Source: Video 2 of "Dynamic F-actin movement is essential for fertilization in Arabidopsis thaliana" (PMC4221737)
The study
In flowering plants, one sperm cell fuses with the egg cell and the other with the larger central cell. The authors film the cytoskeleton in the female gametes of living ovules, and disturb it, to ask how the sperm nuclei reach the female nuclei without a centrosome.

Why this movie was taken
It is part of the basic description of F-actin in the wild-type central cell. Dissected ovules were placed in front of growing pollen tubes (semi in vitro fertilization) and filmed by spinning-disk confocal microscopy. Green is F-actin in the central cell (Lifeact-Venus, FWA promoter). Red ovals, where visible, are sperm chromatin (H3.10-mRFP1); the red line is autofluorescence marking the central cell outline. Arrowheads point to a ring-shaped F-actin network at the micropylar end of the central cell, which surrounds the egg and synergid cells. Single panel; 16 frames, 1 min apart, clock 00:00 to 15:00 (min:s). Time-lapses used 7–10 z-planes; whether these frames are projections is not stated. No scale bar.

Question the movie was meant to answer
What happens, if anything, to the micropylar F-actin ring and other central cell F-actin during fertilization, and when?

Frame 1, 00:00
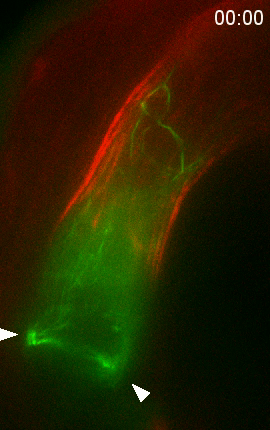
The central cell is the large, diploid partner in double fertilization. Its micropylar end fits around the egg and two synergids, and after fusing with one sperm it founds the endosperm. Normally a pollen tube enters a synergid and bursts, leaving two sperm cells at the boundary between egg and central cell. Each then fuses with one female gamete, and its nucleus must travel to the female nucleus. Plant gametes lack the centrosome and sperm aster that many animals use for this, so F-actin is the candidate transport system. The experiment asks whether that network, especially its micropylar ring, reorganizes around sperm arrival.

At this moment the ring appears assembled: Lifeact is concentrated at two patches on opposite flanks of the micropylar end, joined by a thinner, fainter arc, as expected for a ring seen nearly edge-on. The dim area just chalazal to it is probably the egg apparatus, where the FWA promoter is not expressing Lifeact. Fine cables run lengthwise through the cell from this end, while a few thicker, curved bundles toward the chalazal end probably follow strands around the vacuole. No sperm chromatin is recognizable inside the embryo sac; only a faint mRFP1 spot shows well beyond the micropylar end, possibly sperm in an approaching tube. This frame probably precedes delivery and provides the baseline.

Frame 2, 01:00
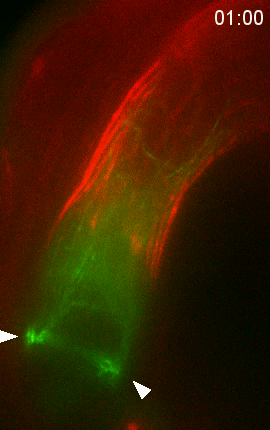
The central cell keeps its micropylar ring in place while remodelling the filaments within it. Both flanking patches remain, but the one that trailed into the arc is now a compact cluster of short, roughly parallel filaments, and the other has opened into a small mesh. The arc between them is fainter. Turnover and sliding of bundles probably maintain such a structure, although a slight focus shift could also hide part of the arc.

Actin now also faintly outlines the chalazal side of the dim area, which supports reading it as the egg apparatus wrapped by central cell cytoplasm. Toward the chalazal end, the thick curved bundles have largely given way to thinner ones, some along the opposite side wall. Bundles in plant cells can move this far in a minute with streaming strands, but leaving the focal plane would look similar.

The mRFP1 spot beyond the micropylar end is now compact and much brighter, and lies farther to one side than the faint one seen a minute ago. The change fits sperm chromatin moving within an arriving pollen tube, but part of it lies outside the view and autofluorescence is possible, so sperm arrival remains unproven.

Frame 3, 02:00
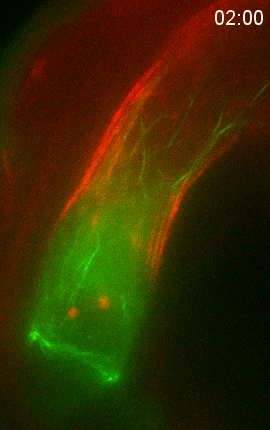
The pollen tube has now discharged. Two compact H3.10-mRFP1 spots, the two sperm nuclei, lie close together near the chalazal edge of the dim egg apparatus, about where egg and central cell meet. Neither was there a minute ago, and the spot beyond the micropylar end is gone, so that spot was probably sperm chromatin in the arriving tube. Such a jump fits bulk ejection as the tube bursts better than transport on central cell actin. In other Arabidopsis work, delivered sperm pause for several minutes before fusing; nothing here shows fusion yet.

The micropylar ring persists through delivery. Its arc is now a continuous bundle, split in places into finer strands, and one flank lies slightly farther toward the micropyle. Discharge into the synergid may have pushed on the surrounding central cell and brought more of the ring into focus; actin recruitment is also possible. Cables toward the chalazal end are also sharper, which favours at least some focus change.

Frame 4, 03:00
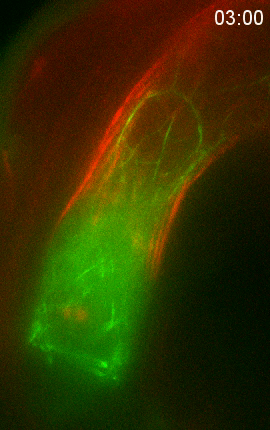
The sperm pair has stayed at the egg–central cell boundary but drawn together: one nucleus has hardly moved, while the other has shifted sideways until the two nearly touch. Neither has headed chalazally into the central cell, so this looks like unfused sperm settling after discharge rather than actin-driven nuclear transport. Both are dimmer and blurrier, which probably means they sit out of focus; chromatin decondensation would be surprisingly early.

The central cell's micropylar ring has loosened. Its continuous arc is now faint and broken, and its flanks have frayed into short filaments, with others running chalazally beside the egg apparatus. This may be the start of disassembly, but the arc also faded and recovered earlier, so one frame cannot settle it.

Toward the chalazal end, a thin actin bundle now traces a large oval, probably cortical cytoplasm around a vacuole lobe, revealed by streaming or a new focal plane.

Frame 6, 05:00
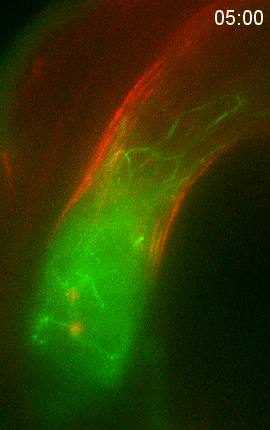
The two sperm nuclei have parted along the micropylar–chalazal axis. By 04:00 the side-by-side pair has turned until one lies chalazal to the other, and the micropylar nucleus moves at least as far as its partner in that turn. By 05:00 the chalazal one is moving away while the other nearly stops, so their separation has doubled since 03:00. This fits repositioning of the pair followed by one sperm entering each gamete: the chalazal nucleus is probably the central cell's, the other the egg's. Separation alone does not prove fusion. Both nuclei have sharpened and brightened again, so their dimming at 03:00 was defocus, not decondensation.

Short central cell filaments branch just chalazal to the leading nucleus, then flank it. They could be engaging it, but no actin aster clearly encloses it.

The micropylar ring goes unevenly. At 04:00 one flank loses its bright cluster, while the other has compacted again and a thin arc has returned. By 05:00 the remaining flank has split and thinned, and the arc has moved chalazally to cross near the trailing nucleus. Disassembly and inward movement both remain possible. In other Arabidopsis work, central cell F-actin moves constantly inward from the cell periphery [PMC6491811].

Toward the chalazal end, the oval bundle's crest moved progressively inward before the loop gave way to wavy bundles, which favours real movement over a focus change.

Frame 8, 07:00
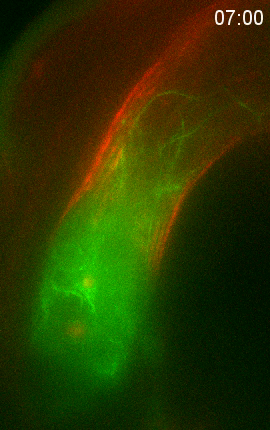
The central cell now gathers F-actin around the leading sperm nucleus, the strongest sign yet that this nucleus lies inside it. Lifeact brightens around that nucleus by 06:00, with filaments reaching chalazally and a short one pointing back. By 07:00 the brightest filaments lie on its micropylar side, joining a curved bundle. The nucleus keeps advancing chalazally and sideways, while its partner barely moves. Movement with a local actin cluster fits actin-based transport. In other Arabidopsis work an F-actin aster surrounds the sperm nucleus and travels with it [PMC6491811]; this cluster may be an incomplete one, and pulling and pushing cannot be distinguished here.

At 06:00 the dim egg outline almost disappears and some Lifeact signal also overlies the trailing nucleus, probably central cell cytoplasm above or below the egg brought in by a focus change. By 07:00 the dim area is back, with the trailing nucleus inside it beneath the bundle, fitting entry into the egg. That nucleus has become fainter, from early decondensation or defocus.

The micropylar ring has largely broken down: its arc and remaining flank cluster are lost by 06:00, leaving faint remnants. Because the egg outline returns at 07:00 and the ring does not, a passing focus change is an unlikely explanation. The new bundle could be ring actin moved inward or newly assembled filaments. Chalazal bundles keep rearranging, so the loss is not a cell-wide actin collapse.

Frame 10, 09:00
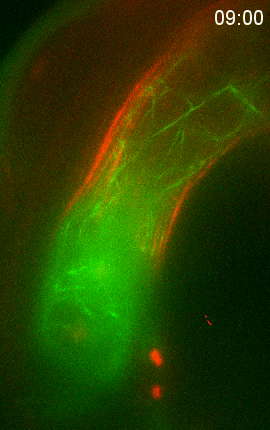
The leading sperm nucleus continues chalazally and sideways through the central cell, covering slightly less distance in the second minute. At 08:00 its brightest actin patch has switched to the chalazal side, with a thin strand trailing micropylarly. By 09:00 both are lost and short bundles lie between the nucleus and the side wall. This changing contact fits a transient aster-like assembly, though I still cannot tell pulling from pushing.

Its H3.10-mRFP1 signal falls to about a third of its 07:00 contrast and spreads, while wall autofluorescence stays steady, so this is not general bleaching. The chromatin may be decondensing at the central cell nucleus, whose position I cannot see, or leaving focus. The trailing nucleus stays put and also dims, which keeps a shared focus change possible.

Only a weak Lifeact patch marks one former flank of the micropylar ring, fainter still at 09:00. Bundles persist chalazal to the egg apparatus and rebuild into a straighter mesh toward the chalazal end, so actin loss remains local.

Two compact, bright mRFP1 spots advance alongside, outside the central cell. The first enters view at 08:00, and the pair covers at least four times the leading nucleus's distance in the next minute. They are probably another sperm pair carried in a second pollen tube; nothing shows its discharge.

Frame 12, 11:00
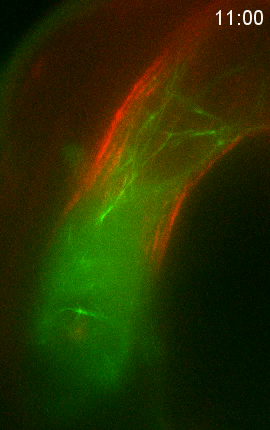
The leading sperm nucleus appears to have finished most of its journey through the central cell. At 10:00 its faint H3.10-mRFP1 haze remains almost where it was at 09:00, with a small actin patch over and beside it. By 11:00 the haze cannot be distinguished. Stopping before fading fits arrival at the central cell nucleus and chromatin dispersal, but defocus remains possible and karyogamy is not shown. The short bundles that lay toward the side wall are lost at 10:00, yet a small, fuzzy Lifeact patch is still present near the nucleus's last position at 11:00. Local actin has thinned rather than clearly dispersed.

The trailing nucleus stays put, probably in the egg. Just chalazal to it, two fine strands at 10:00 give way to one brighter, bent bundle, probably central cell actin draped over the egg. The micropylar ring has not re-formed: only a weak patch on one flank comes and goes. The bent bundle could be residual or newly assembled.

Toward the chalazal end, bundles break into short pieces, then reconnect into a mesh within a minute, so actin there remains dynamic.

The outside sperm pair slows sharply by 10:00, then is lost; no matching spots appear inside, so delivery is unproven.

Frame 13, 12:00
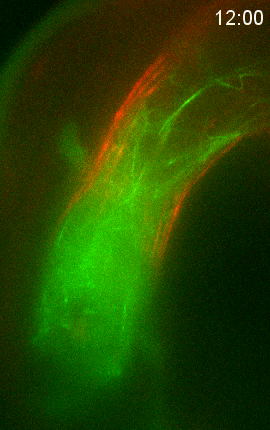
The central cell is still reshaping its actin after the leading sperm nucleus faded, and the ring has not rebuilt. The bent bundle over the egg has given way to short pieces around the dim area, with a thin lengthwise strand along one side of the egg apparatus. Severing or depolymerization would explain such a rapid loss, and the strand could be new or newly in view. These scattered filaments do not join into an arc, so I would not call this ring recovery.

The cell looks brighter overall, but tissue that lacks the Lifeact reporter brightens by the same factor, about one and a half, after dimming by a similar factor a minute earlier. This is an exposure or display change, so it gives no evidence that bundles have dissolved into fine filaments or monomers. The bright bundle chalazal to the egg still thins, which is a change in its structure.

Toward the chalazal end, a long curved bundle with a kinked tip replaces the angular mesh. Kinks like this suggest buckling under myosin or streaming forces.

The trailing nucleus remains a faint H3.10-mRFP1 haze in the probable egg; the leading one is still not distinguishable.

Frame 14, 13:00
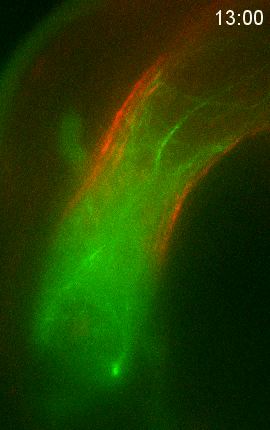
The central cell is regathering some F-actin into bundles near the egg, but not into its former ring. The scattered short pieces give way to one straight, oblique bundle just chalazal to the dim egg apparatus. A thin strand curves along one flank and ends in a compact bright Lifeact focus near the micropyle, where only a weak patch lay before. Bundling or new polymerization could concentrate actin there, possibly at a cortical anchor. With only one flank bright and no strong arc joining the two, I read this as local reorganization. The egg apparatus outline is clearer while lengthwise filaments farther chalazally blur, so a focus change probably contributes.

Toward the chalazal end, the curved bundle shifts micropylarly, loses its kinked tip and bends at its near end, consistent with continued myosin or streaming forces.

The trailing nucleus remains a faint H3.10-mRFP1 haze in the probable egg; the leading one is still not distinguishable.

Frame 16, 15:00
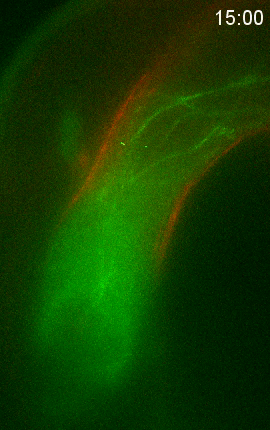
The central cell ends the movie without its micropylar ring, while its chalazal actin stays active. The bright focus near the micropyle is lost by 14:00, so the regathering at 13:00 was transient. Just chalazal to the egg apparatus, the oblique bundle gives way to a short, thick piece and a straight lengthwise strand, then to faint streaks in diffuse Lifeact signal. Filament disassembly or finer, unresolved actin would explain this, though defocus may contribute.

Toward the chalazal end, the curved bundle shortens and hooks, then a long branched bundle and a kinked one appear by 15:00. This continued remodelling argues against general actin loss.

The trailing nucleus's H3.10-mRFP1 haze is barely distinguishable by 15:00, but wall autofluorescence in the same channel falls by more than a third over these two minutes. Bleaching or a display change can account for most of the fading, so it is not evidence of chromatin dispersal, and karyogamy remains unproven.

Overall, the ring persists through sperm delivery and fluctuates at 03:00. It loses one bright flank by 04:00, thins and moves chalazally by 05:00, and is largely gone by 06:00, as the leading nucleus migrates. The timing suggests that fertilization triggers its breakdown, perhaps freeing actin for transport, but this movie cannot test cause.

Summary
The central cell wraps the egg apparatus with a micropylar F-actin ring and carries a separate bundle network toward its chalazal end. The ring is assembled at 00:00 and fluctuates but persists when two sperm nuclei appear together at 02:00, probably at the egg–central cell boundary. At 03:00 the nuclei lie side by side and the ring looks frayed. One bright flank is lost by 04:00 as the pair turns, and the rest thins and moves chalazally by 05:00 as they separate. By 06:00–07:00 only remnants remain.

The leading nucleus meanwhile advances chalazally, probably inside the central cell, with Lifeact-labelled filaments gathered beside it. This fits actin-based transport without a centrosome. The nucleus nearly stops at 09:00–10:00, then becomes indistinguishable, as expected if its chromatin disperses at the central cell nucleus, though defocus is possible. The other, probably in the egg, barely moves; its late fading largely follows dimming of the whole mRFP channel. Brief bundles form near the egg at 11:00–13:00, but no ring returns. Chalazal bundles keep rearranging to the end. Neither plasma membrane fusion nor karyogamy is directly visible.

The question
The movie answers partly. The central cell's ring is present before sperm delivery (00:00) and survives it (02:00). It loses one flank by 04:00, shifts inward by 05:00, and is reduced to remnants by 06:00–07:00 while the leading nucleus migrates. It has not re-formed at 12:00 or 15:00. Other actin gathers transiently around the migrating nucleus (06:00–09:00), while chalazal bundles rearrange throughout.

The order of events is fairly clear, and the egg outline returns at 07:00 without the ring, which argues against a passing focus change. In the paper's movie of a mature wild-type central cell (Video 3), with no sperm marker, the long micropylar flank bundle lasts 15 minutes, so imaging alone need not remove such actin. In its other sperm-delivery movie (Video 1), micropylar actin thins but still partly outlines the egg at the end, so the speed and completeness of loss may vary. The exact trigger is not clear: fusion is unseen, and one ovule cannot separate fertilization from tube discharge. Inward movement and disassembly also remain unresolved.

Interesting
1. Central cell actin beside the leading nucleus changes sides: micropylar at 07:00, chalazal at 08:00. The nucleus may be carried by short-lived, alternating contacts rather than a stable aster. I am moderately sure of the switch, unsure of the mechanism. Faster volumetric imaging, with actin or myosin inhibition, could separate pulling from pushing.

2. Ring loss is stepwise and local: one flank goes by 04:00, the other by 06:00, while chalazal bundles persist. The micropylar network may be under regional control, perhaps released first on one side. I am fairly sure of the order here, but not that it is general. Where the actin goes is unknown, because changes in diffuse Lifeact signal are shared by surrounding tissue and cannot report it. Photoconvertible actin and full z-stacks at fixed exposure would test this.

3. Two compact mRFP1 spots travel outside the central cell at 08:00–10:00, much faster at first than the nucleus inside, probably sperm in a second tube. In intact pistils the block to a second tube on the funiculus is not strict for the first 45 minutes [PMC11169409], so a late arrival is plausible; the semi in vitro assay may also weaken it. My confidence is low to moderate; a tube membrane marker and longer filming would show its identity and fate.

